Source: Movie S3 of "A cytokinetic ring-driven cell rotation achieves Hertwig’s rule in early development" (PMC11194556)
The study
The authors ask how dividing cells in early embryos orient their division relative to the cell's long axis. They use C. elegans two-cell embryos inside the eggshell, mainly the anterior cell (AB), and change the forces acting on the mitotic spindle.

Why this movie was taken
It is the lin-5(RNAi) condition, to be compared with a control embryo. LIN-5/NuMA is the dynein-associated protein needed for pulling forces from the cell cortex on astral microtubules; RNAi by feeding is used to reduce it. The embryo is compressed, so AB has a long and a short axis in this view. GFP::tubulin labels microtubules of the mitotic spindle and is shown in inverted contrast (dark = more signal). LIN-5::ePDZ::mCherry is also present but not shown. Single panel: spinning-disc signal from AB projected onto the dorsal-ventral/left-right plane, viewed along the anterior-posterior axis. The printed clock (mm:ss) runs from 00:00 to 03:44 over 29 frames, about 8 s apart. Scale bar 10 µm.

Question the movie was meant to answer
With LIN-5 reduced, how is the AB spindle oriented relative to the cell's long axis, and do its angle and length change over time?

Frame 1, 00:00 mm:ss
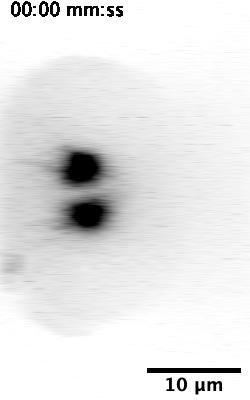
The AB cell of a two-cell *C. elegans* embryo is building the spindle whose axis will set its division plane. Centrosomes nucleate microtubules inward to chromosomes and outward as asters toward the cortex. Normally, LIN-5, held at the cortex by GPR-1/2 and Gα, recruits dynein, which pulls on astral microtubule ends and can rotate, centre and stretch the spindle. With LIN-5 depleted, the experiment asks what orienting influence remains: probably microtubules pushing against the cortex, dynein pulling in the cytoplasm, or flows and contacts that move the whole cell. RNAi may leave some LIN-5, so residual pulling is possible.

AB is about 30 µm long. Compression shortens it along the imaging depth, where one flank lies outside the view and the other fades, so its short axis cannot be measured here. GFP::tubulin is concentrated at two compact poles roughly 5 µm apart, centre to centre, near the middle of the cell's length, with only faint astral fibres reaching outward. The spindle is therefore short, and the weaker tubulin signal between the poles, where chromosomes should lie, suits early mitosis up to about metaphase; chromosomes are unlabelled, so the stage is a guess. The pole-to-pole axis already lies within about 10° of the long axis, so the question becomes whether the spindle holds this alignment as it elongates.

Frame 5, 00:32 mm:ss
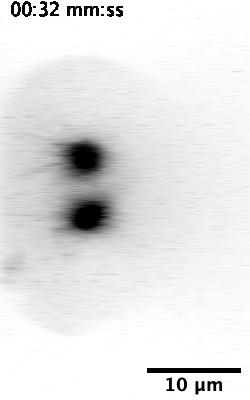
The AB spindle is lengthening while staying close to the cell's long axis. The poles separate from about 4.8 to 5.9 µm in 32 s, in small steps from frame to frame (roughly 2 µm/min). Their axis wobbles within about 10° of the long axis without a sustained turn, so this interval shows elongation rather than reorientation.

With LIN-5 reduced, strong cortical pulling is an unlikely main driver, so sliding and growth of microtubules inside the spindle probably push the poles apart; residual LIN-5 could still contribute. Anaphase may be starting, but unlabelled chromosomes leave late assembly possible. A spindle tilting out of this projected plane could also add apparent length.

Elongation is lopsided: one pole moves about 1 µm toward its end of the cell while the other barely shifts. A small drift of the whole spindle toward that end would explain this, as would unequal forces on the two asters. AB's ends stay in place, so the cell itself did not shift.

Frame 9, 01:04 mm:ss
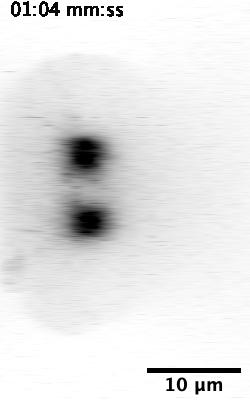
The AB spindle keeps elongating along the cell's long axis, and both poles now move outward. They separate from about 5.9 to 6.9 µm, again close to 2 µm/min, by about 0.4 µm at one pole and 0.6 µm at the other, while their axis settles to about 3° from the long axis.

This steady, two-sided separation fits a force generated between the poles, probably antiparallel microtubules sliding apart in the spindle midzone. In one-cell embryos, removing GPR-1/2 together with the midzone bundler SPD-1 slows elongation, from about 0.09 to 0.06 µm/s, but does not abolish it (PMC10634869). So continued elongation is not itself evidence of residual cortical pulling. The earlier lopsided movement did not persist, so a passing drift of the spindle is more likely than a lasting imbalance between asters.

GFP::tubulin at the poles is slightly less compact, with diffuse signal on the sides facing the pale middle. This could be half-spindle microtubules spreading as anaphase proceeds, but the change is small. The flanks where a furrow would form are out of view or too faint to judge.

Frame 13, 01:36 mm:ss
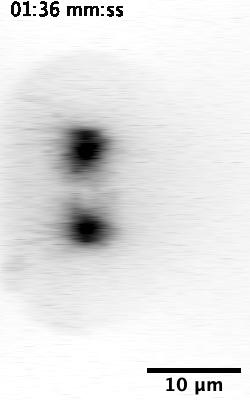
The AB spindle is still elongating from a nearly fixed midpoint, as expected if force generated within the spindle pushes both poles outward. Pole separation rises from about 6.9 to 8.3 µm in 32 s, roughly 2.5 µm/min. That is perhaps slightly faster than before, though blurred pole centres make the difference uncertain. Each pole moves about 0.7 µm, and the axis stays within about 5° of AB's long axis, so the spindle lengthens without turning.

The continued elongation makes anaphase B more likely than late spindle assembly. Sliding of midzone microtubules probably contributes, but residual LIN-5 pulling equally on both asters would look similar.

GFP::tubulin at one pole now stretches along the spindle axis, with an outer portion and a tail toward the midzone, while the other pole stays compact. This may be centrosome remodelling plus half-spindle microtubules.

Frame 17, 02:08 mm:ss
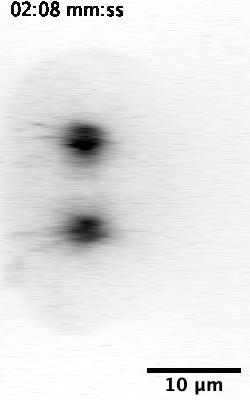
The AB spindle is still elongating along the cell's long axis, back at about its earlier pace of 2 µm/min. Its poles separate from about 8.3 to 9.3 µm in 32 s. The pole axis now lies within about 1° of the long axis, having closed slowly from about 8° at the start; this drift is small, so it need not be an active correction. Net movement is uneven: one pole advances about 0.8 µm while the other first moves outward, then returns close to where it began. At the last step both poles shift the same way without turning, so the whole spindle probably drifted slightly. AB's end ahead of the advancing pole begins to extend while the opposite end stays put, so the cell itself is changing shape.

GFP::tubulin weakens and loosens, most clearly at the less advanced pole, and the tails facing the midzone fade. Probably the centrosomes hold fewer microtubules and the half-spindles are dismantling as Cdk1 activity falls. Bleaching could contribute, but the two poles lie at the same depth, so their difference argues against it being the only cause. A few astral fibres stand out toward one flank of AB, showing that asters persist despite LIN-5 reduction. This flank is the one nearer the microscope, so fibres on the other side may simply be lost with depth. Whether any push on the cortex is not visible.

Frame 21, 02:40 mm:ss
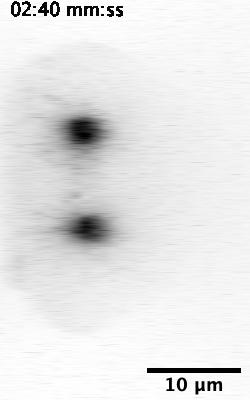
The AB spindle is still elongating close to the cell's long axis, at about the previous pace. Its poles separate from about 9.3 to 10.3 µm (just under 2 µm/min), so length has about doubled since the start. The pole axis tilts by only 2-3° from near-perfect alignment, so the spindle remains well aligned.

AB lengthens with it, but from one end: the end ahead of the leading pole extends by about 0.7 µm while the opposite end stays fixed, taking the cell from about 30 to 31 µm. The leading pole advances about 1 µm toward that end; the other moves slightly outward and then returns. Cytoplasm moving into the extending end could carry the whole spindle and make symmetric elongation look lopsided, although unequal forces on the asters remain possible. What extends the cell is not reported by this label; cortical contraction as cytokinesis approaches is a guess.

The tubulin tail facing the midzone shrinks at the leading pole, leaving a rounder aster centre, which fits half-spindle disassembly. A faint tubulin spot now persists between the poles, nearer the lagging one. It may be midzone microtubules bundling into a late central spindle, though its off-centre position makes this tentative. Individual astral fibres come and go toward the flank nearer the microscope.

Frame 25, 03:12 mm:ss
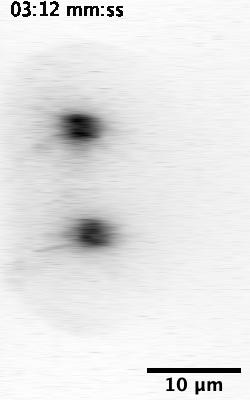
The AB spindle elongates further and then slows, still close to the cell's long axis. Pole separation rises from about 10.3 to 11.4 µm; about 0.75 µm of this comes in the first 16 s and less than 0.3 µm in the next 16 s. Both poles move outward by a similar amount, about 0.5 µm, while AB's extended end stops advancing. That weakens the idea of a lasting imbalance between asters and fits a force from within the spindle. The slowing may mark the approach of the end of anaphase B, but two steps are too few to be sure.

The pole axis tilts another 3-4°, to about 6° from the long axis. It has moved the same way since about 02:16, when it was almost exactly aligned. This is therefore a slow drift away from alignment rather than frame-to-frame wobble, and certainly not a correcting rotation, although it stays within 10°.

The tubulin spot between the poles did not persist, so it is poor evidence for a central spindle. A straight astral fibre, probably a microtubule bundle, now extends about 6 µm from one pole centre toward AB's flank; contact with the cortex is not resolved.

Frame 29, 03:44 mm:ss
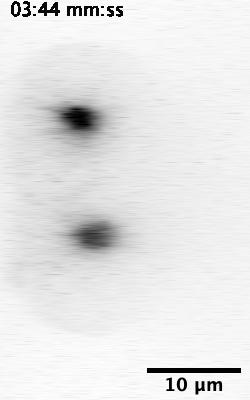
The AB spindle resumes elongating along the cell's long axis: it gains little for about 8 s, then its poles separate from about 11.4 to 12.5 µm. The slower phase was therefore brief and did not mark the end of anaphase B. The pole with more tubulin moves outward about 0.9 µm and the other only about 0.2 µm, so uneven movement recurs, now without further extension of AB's end. Drift added to midzone sliding, or unequal forces on the asters, could explain it.

The straight astral fibre fades within about 16 s, as a dynamic microtubule bundle would, although it could also have left focus. The paler pole stays diffuse and holds about a fifth less signal than the other; it also lies about 1.5 µm deeper, which can explain part of the difference.

Overall, the spindle lengthens about 2.5-fold at a fairly steady 2 µm/min and stays within roughly 10° of the long axis. Its slow tilt away from alignment reaches about 8° and then stops. Strong LIN-5-dependent pulling is thus probably not needed to elongate the spindle or keep it near the long axis, though residual LIN-5 remains possible. Because the spindle began aligned, this embryo cannot show whether a misaligned one would be corrected. No midzone bundle is resolved, and the flanks where a furrow would form cannot be judged.

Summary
In AB, centrosome asters organise a bipolar spindle, and the axis between its poles predicts the division axis. With LIN-5 reduced, dynein should pull weakly from the cortex, so forces inside the spindle and any residual pulling or astral pushing must do more.

The spindle begins short and nearly aligned with AB's long axis. Its poles, marked by GFP::tubulin, are about 5 µm apart at 00:00, 6.9 at 01:04, 9.3 at 02:08, 10.3 at 02:40 and 12.5 at 03:44. This averages about 2 µm/min, with one brief slower phase after about 02:56. The axis drifts slowly within about 8° of the long axis, first toward it and then away, without a large rotation. AB itself lengthens from about 30 to 31 µm, mostly between 02:00 and 02:40 and only at one end.

GFP::tubulin weakens at the poles, especially at one, by about 02:08, while fine astral fibres persist. Anaphase elongation is probable, driven at least partly by midzone microtubule sliding. However, chromosomes are unlabelled and no clear midzone is resolved. The flanks where a furrow would form are cropped or lost with depth, so cytokinesis cannot be judged.

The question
In this embryo, the AB spindle lies close to the cell's long axis throughout, and its length increases about 2.5-fold. In projection, the angle is about 8° at 00:00, falls to about 3° by 01:04 and almost 0° by 02:16, then returns to about 7-8° by 03:44, so there is no lasting turn.

The movie answers clearly for this embryo's projected angle and length; tilt along the viewing axis and AB's faint edge limit precision. The companion control embryo behaves differently: its spindle starts about 8 µm long and oblique, tilts further to nearly 60° from the long axis, then turns to within about 5° by 02:08. It elongates to about 16 µm, at about 5 µm/min during that turn. The LIN-5-reduced spindle is therefore shorter, lacks this fast phase and makes no such turn. With one embryo per condition and no independent stage marker, this remains a comparison of examples. Alignment and elongation probably do not need strong pulling, but depletion is not measured, and a spindle that begins aligned cannot test correction.

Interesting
1. The poles move unequally: about 5.3 µm for one and 2.3 µm for the other. AB extends about 1.4 µm toward the leading pole while its opposite end stays fixed, which shifts the cell's midpoint by only 0.7 µm and explains only part of the difference. Unequal aster forces or cytoplasmic flow into the extending end could explain the rest. Moderate confidence; test with membrane and yolk-granule tracking across embryos, and laser-cutting the midzone.

2. The less mobile pole loses more GFP::tubulin. It is already about 12% weaker by 02:08, when both poles lie at the same depth, and about 20% weaker by 03:44, when it lies about 1.5 µm deeper. Its centrosome may nucleate fewer microtubules or disassemble earlier, but depth probably adds to the late difference. Low to moderate confidence; test with SPD-5 and γ-tubulin markers, imaging from the opposite side.

3. The spindle starts at only 5 µm and lengthens steadily, with no clear step marking anaphase onset. Other work finds that early embryonic spindles elongate through both cortical pulling and an intrinsic mechanism (PMC13448692), and steady growth without a fast phase would suit the intrinsic part alone. Early growth could also be late assembly, reduced LIN-5 activity at spindle poles, or a tilted spindle straightening into the projected plane. Low confidence; test with histone-labelled chromosomes, three-dimensional pole tracking and loss of GPR-1/2, which should remove cortical pulling while leaving LIN-5 at the poles.

